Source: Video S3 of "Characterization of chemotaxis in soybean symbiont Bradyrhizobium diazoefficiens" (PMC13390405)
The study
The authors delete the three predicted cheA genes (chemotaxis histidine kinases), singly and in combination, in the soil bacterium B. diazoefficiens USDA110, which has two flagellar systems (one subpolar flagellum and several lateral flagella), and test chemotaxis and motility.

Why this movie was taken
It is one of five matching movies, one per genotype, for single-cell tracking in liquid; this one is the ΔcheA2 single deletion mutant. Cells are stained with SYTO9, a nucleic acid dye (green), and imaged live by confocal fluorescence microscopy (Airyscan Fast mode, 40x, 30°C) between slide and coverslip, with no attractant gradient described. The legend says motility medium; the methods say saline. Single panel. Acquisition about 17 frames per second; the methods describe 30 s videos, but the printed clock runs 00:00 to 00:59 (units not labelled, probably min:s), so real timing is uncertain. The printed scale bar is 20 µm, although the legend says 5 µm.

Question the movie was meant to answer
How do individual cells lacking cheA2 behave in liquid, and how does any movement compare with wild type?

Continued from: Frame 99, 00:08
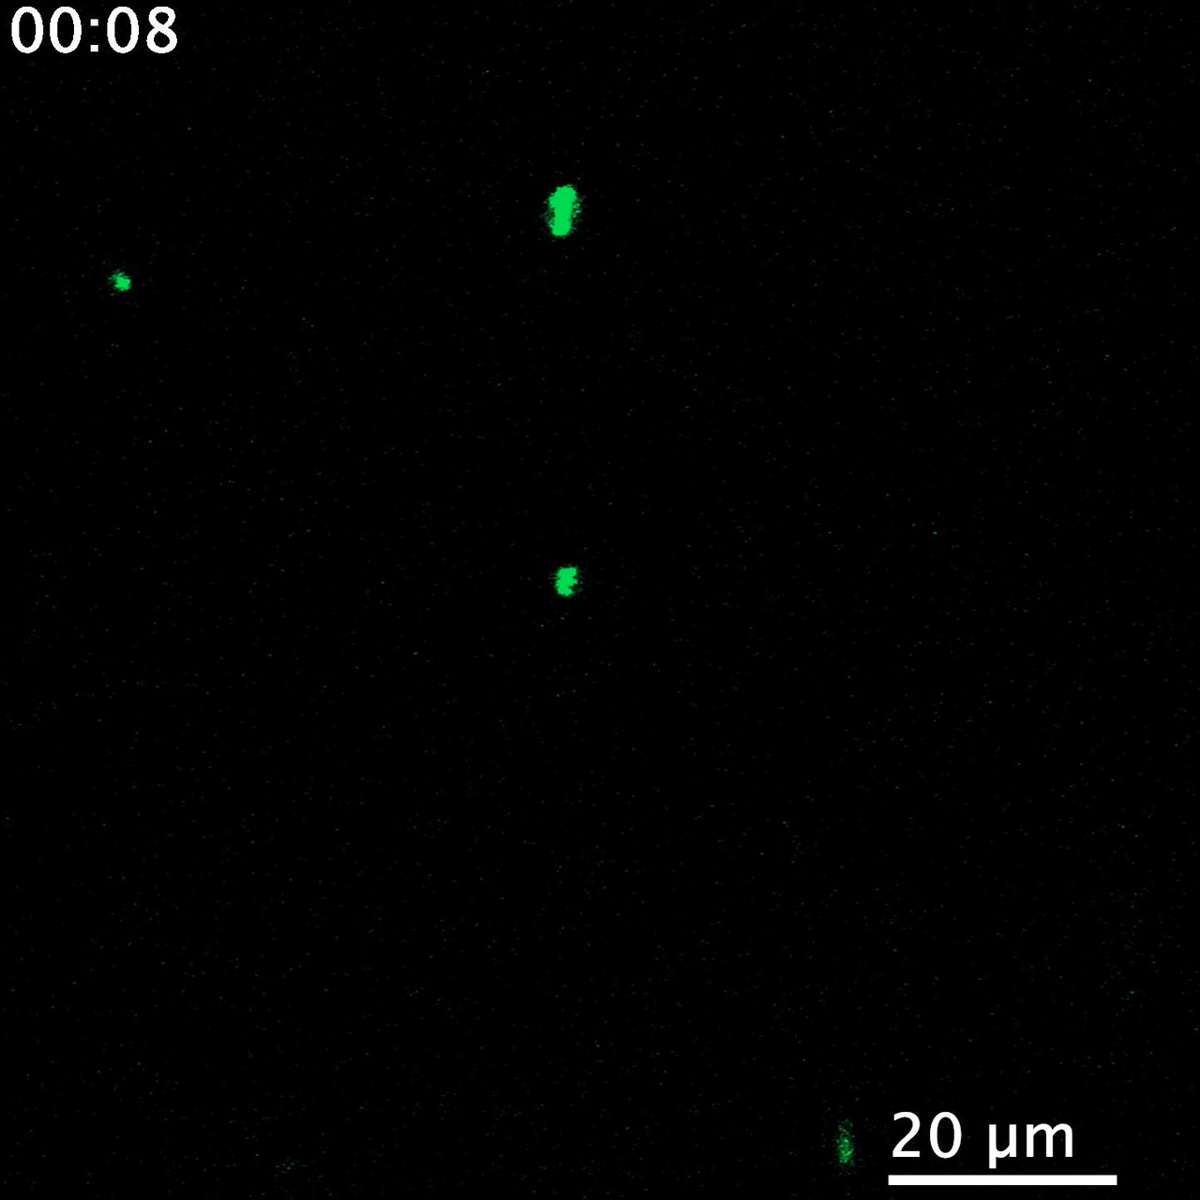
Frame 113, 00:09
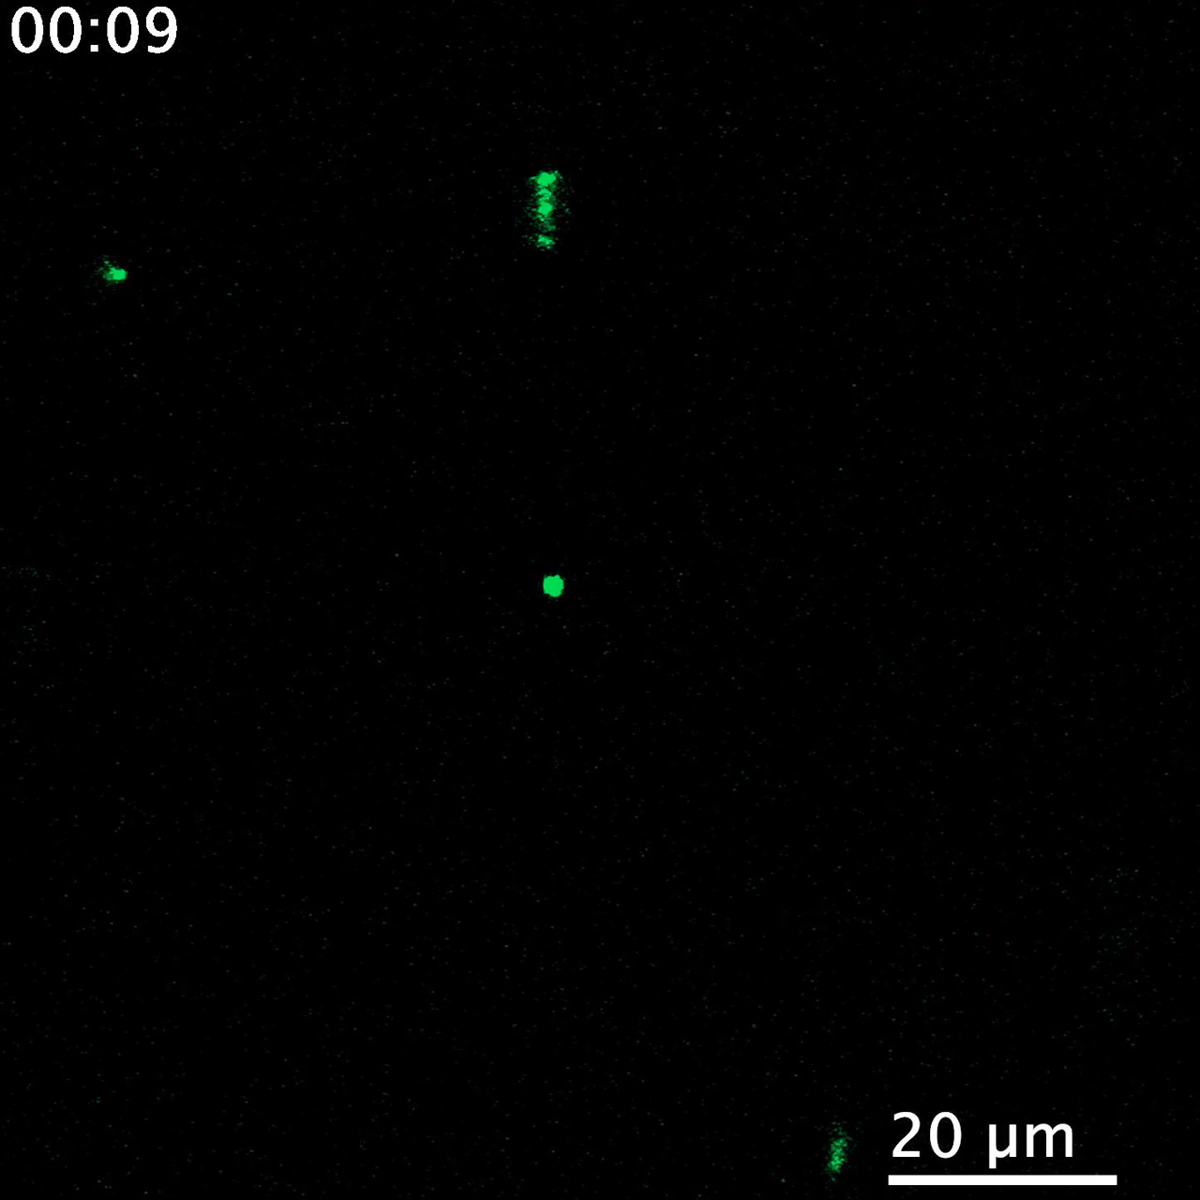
The cells still diffuse, and the one that hinted at a weak flagellar push last time does not turn it into a run. This originally banded cell stays nearly still, steps sideways about 1.3 µm in roughly a quarter of a second, then nearly stops; a driven swimmer would be expected to keep going. That step is about twice the typical Brownian distance for a micron-sized rod, so a brief push remains possible, but chance is a sufficient explanation.

The same cell dims as it lengthens from 4.4 to about 7 µm, then brightens and shortens slightly, as expected if it moved out of focus and partly back. The near-focus rod doubles back, ends about 1.3 µm away and finishes nearly round, probably end-on. The other two shift about 0.9 µm each. All four end slightly toward the same side, which allows weak drift, but their steps differ in timing and size. Weak or inactive flagella remain indistinguishable.

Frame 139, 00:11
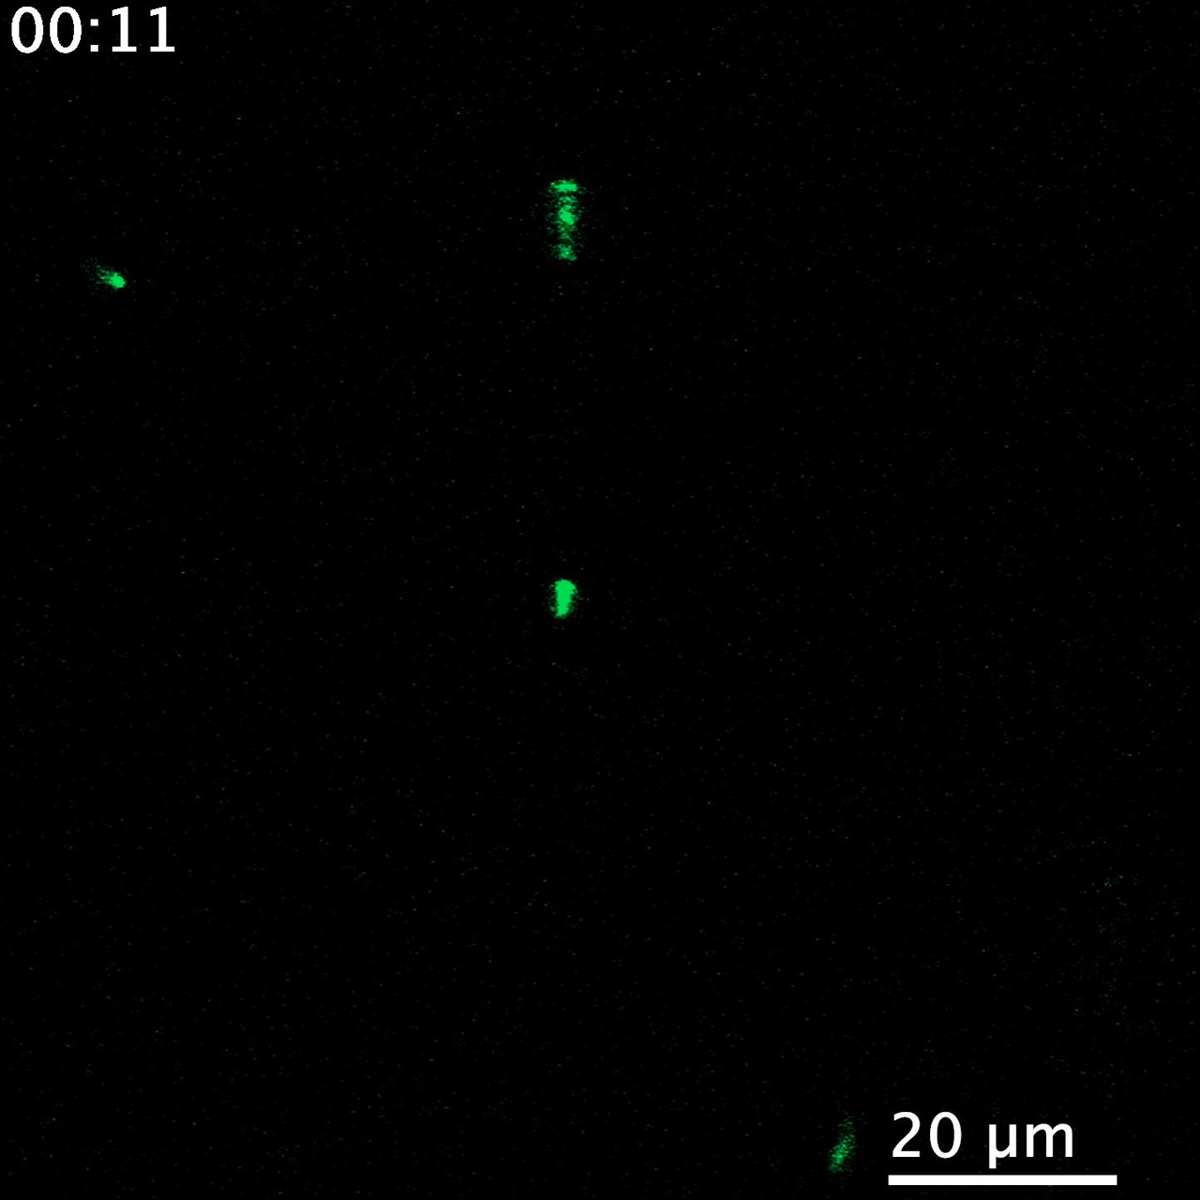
The cells still drift and jostle without a run, but the originally banded cell makes a second abrupt sideways move. It is nearly still at first, shifts about 1.6 µm in roughly a quarter of a second, then mostly stays put. Its neighbours barely move at that instant, so shared flow or stage drift is unlikely. That is over twice the typical Brownian step, so a brief, weak flagellar push gains some support, though chance or a focus-related image shift remains possible.

The near-focus rod stretches from nearly round to about 4.4 µm as bands appear, then brightens and shortens to about 3.5 µm, ending only about 1.4 µm away. The banded cell alternates between about 5 and 7.5 µm, again too fast and reversible for growth. The strongly stretched cells still share one axis. The compact neighbour and the faint cell, less stretched, look oblique in different directions, so their outlines probably show how the bodies themselves are oriented.

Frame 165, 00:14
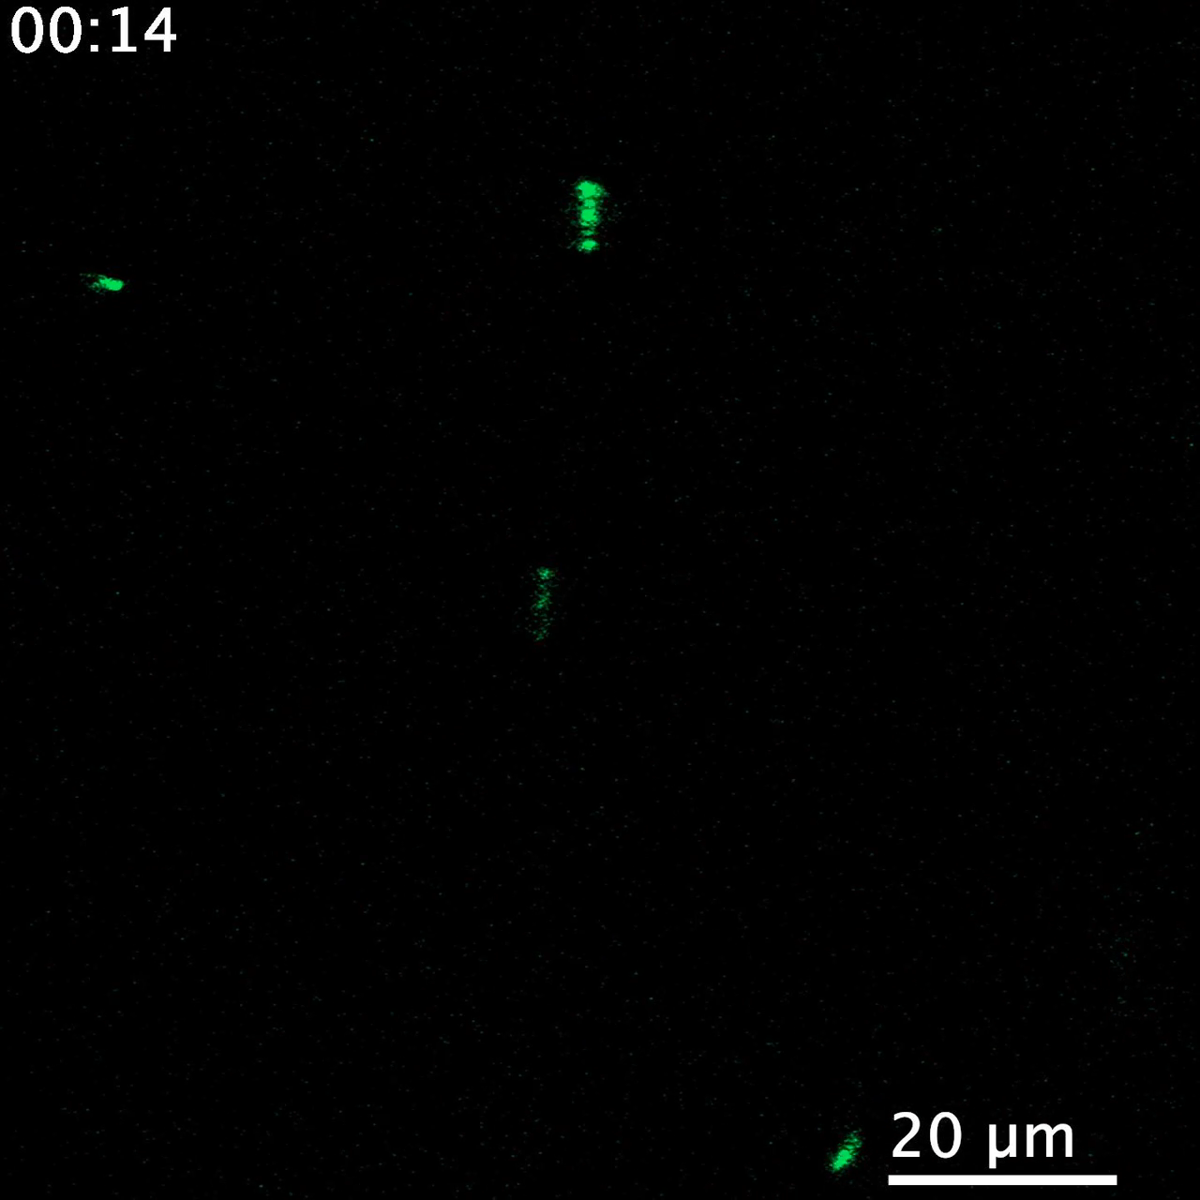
The cells still jostle without a clear flagellar run, but the near-focus rod makes its longest one-way move yet. It first steps sideways, back and out again by under 1 µm each time, then moves about 3 µm the opposite way over roughly a second, dimming as it goes. That is over twice the typical Brownian distance, so weak propulsion is possible, but only at about 3 µm/s, slow for a flagellated swimmer; chance or a defocus-shifted image could also explain it.

Its early back-and-forth steps are matched by the originally banded cell, which suggests a shared disturbance in the liquid and makes that cell's earlier sideways steps weaker evidence for propulsion. The two then part in opposite directions, while the compact neighbour and the faint cell shift only about 0.5 µm, so uniform flow cannot explain the longer move.

In depth, the cells trade places: the rod dims and stretches to about 6 µm, briefly recovering midway, while the banded and faint cells brighten. Their opposite changes favour independent vertical movement over a drifting focal plane.

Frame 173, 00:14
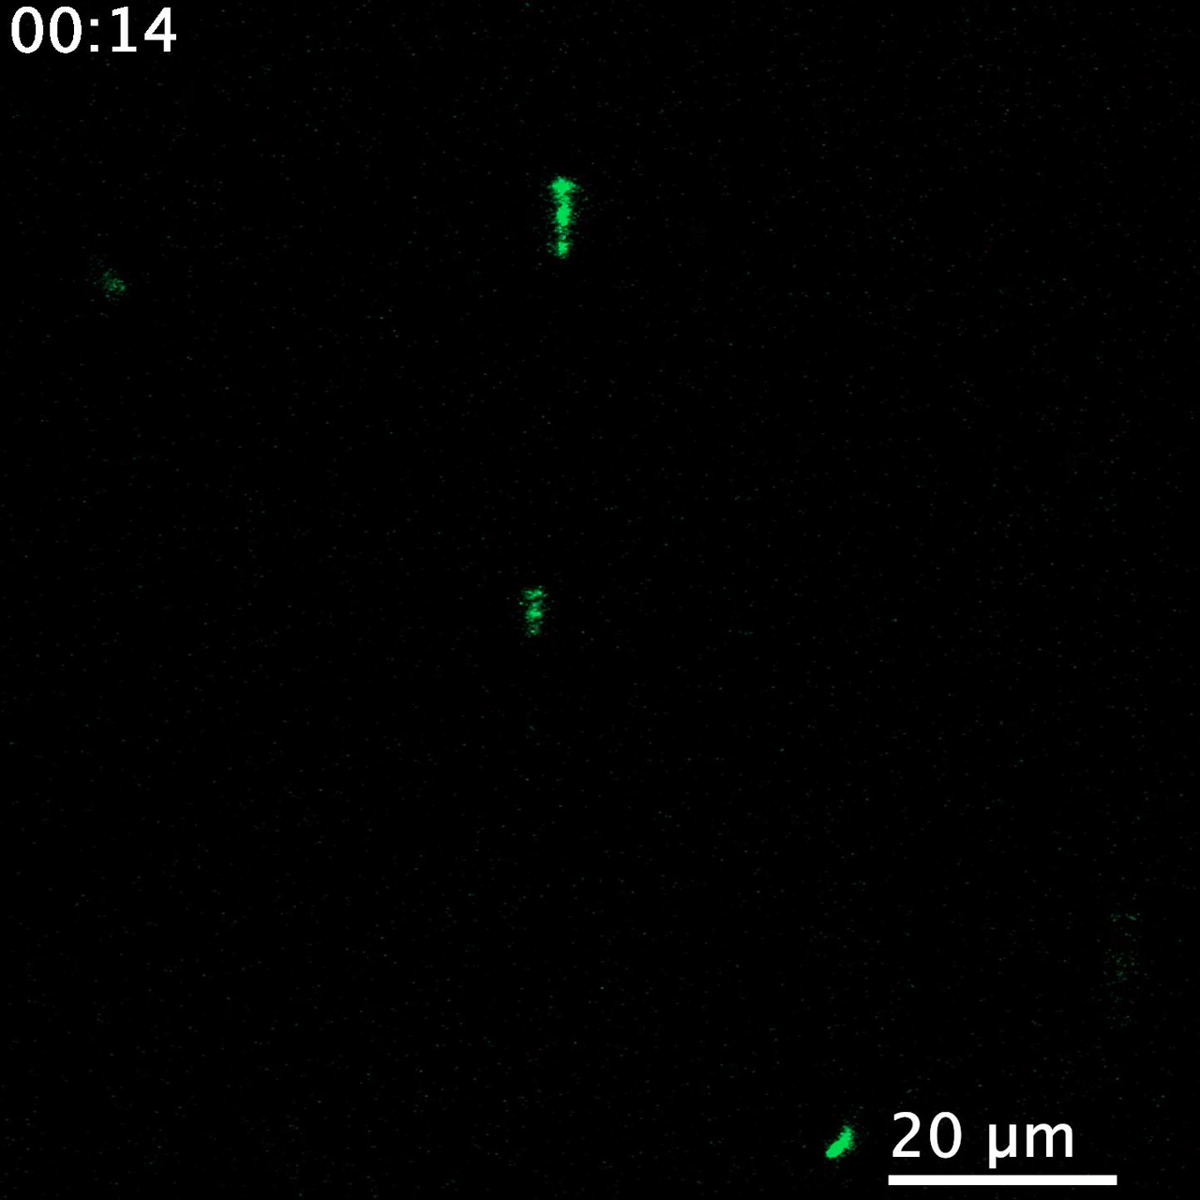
The originally banded cell makes another quick sideways move, the best candidate for weak propulsion among the cells that stay in view. It shifts about 1.6 µm and then another 0.7 µm the same way, 2.3 µm in roughly half a second, over twice the typical Brownian distance. A motor turning weakly or intermittently could do this, but the move is already slowing and is far short of a run. The near-focus rod shifts only about 0.9 µm, partly the same way, and does not keep up its earlier pace, which weakens the case that it was swimming. The compact neighbour moves slightly the opposite way, so uniform flow is not enough.

The cells also keep changing depth independently. The compact neighbour fades to a faint patch while the rod brightens and shortens from about 6 to 4 µm and the formerly faint cell sharpens. Bleaching or a drifting focal plane would not produce such opposite changes.

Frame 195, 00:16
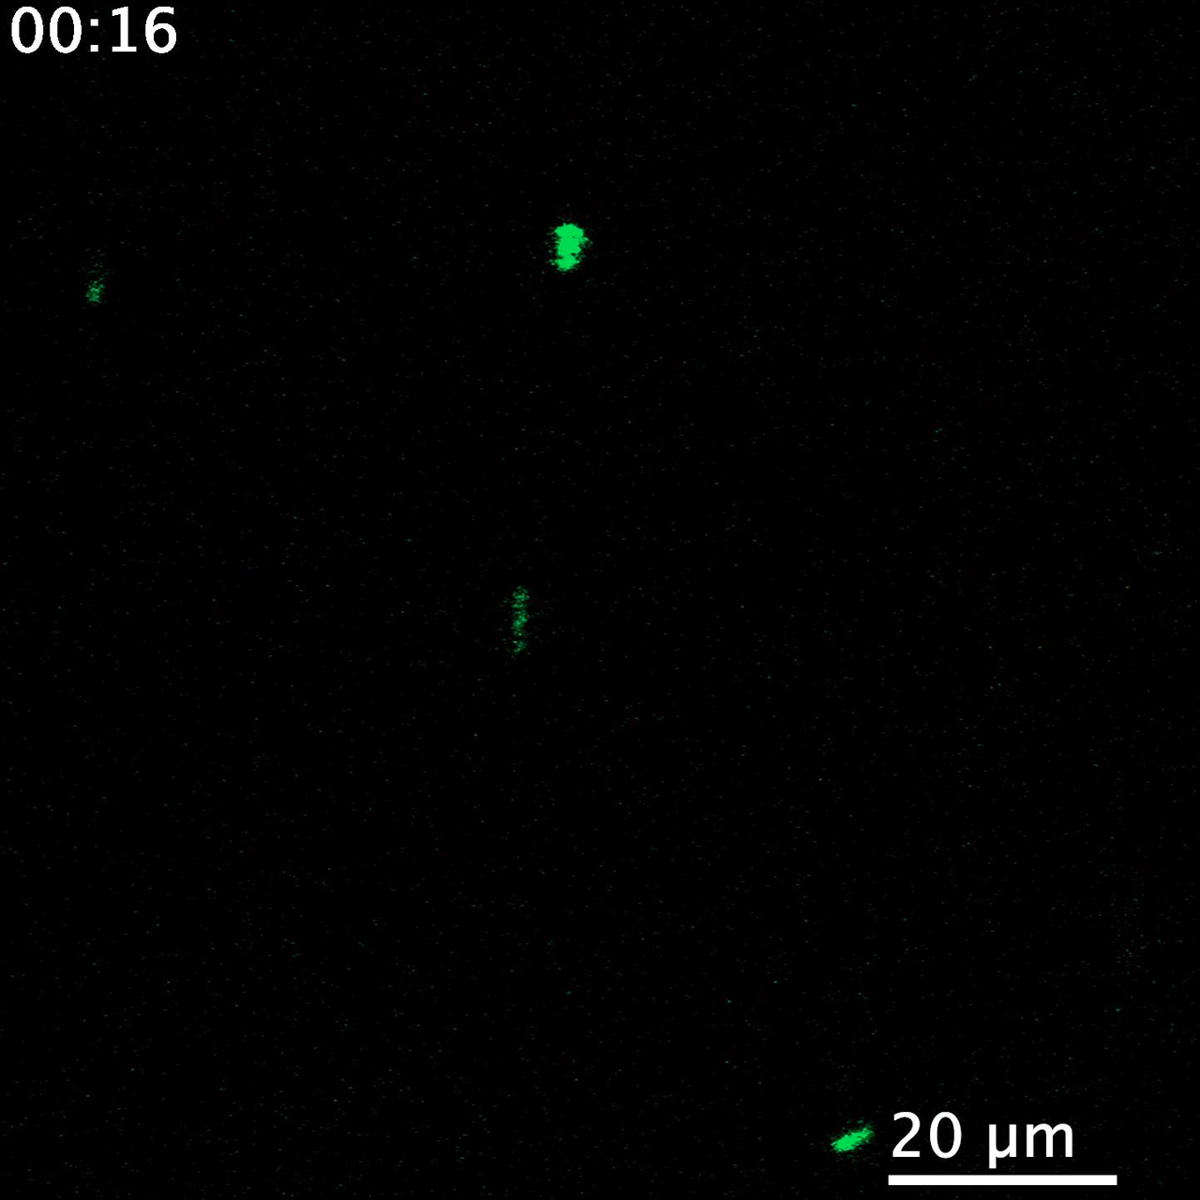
The cells still behave as passive rods, and the best candidate for weak propulsion does not carry its sideways move into a run. The originally banded cell steps back and forth by under 1.5 µm along that direction. Its image centre shifts about 2.6 µm roughly at right angles, fairly steadily over 1.5 to 2 s, about twice the Brownian expectation. But it shortens from about 7 to 4 µm and brightens as it does so, with one end moving much more than the other, so changing depth could account for part of that shift.

The now-sharp, formerly faint cell swings its long axis by roughly 30-40° while moving only about 1 µm, plausible for thermal rotation without flagellar thrust. The near-focus rod jitters, dims and lengthens to about 6 µm, while the compact neighbour drifts about 1.8 µm, briefly sharpening before it fades. Their differing directions and focus changes again argue against uniform flow or a drifting focal plane; weak motors remain possible.

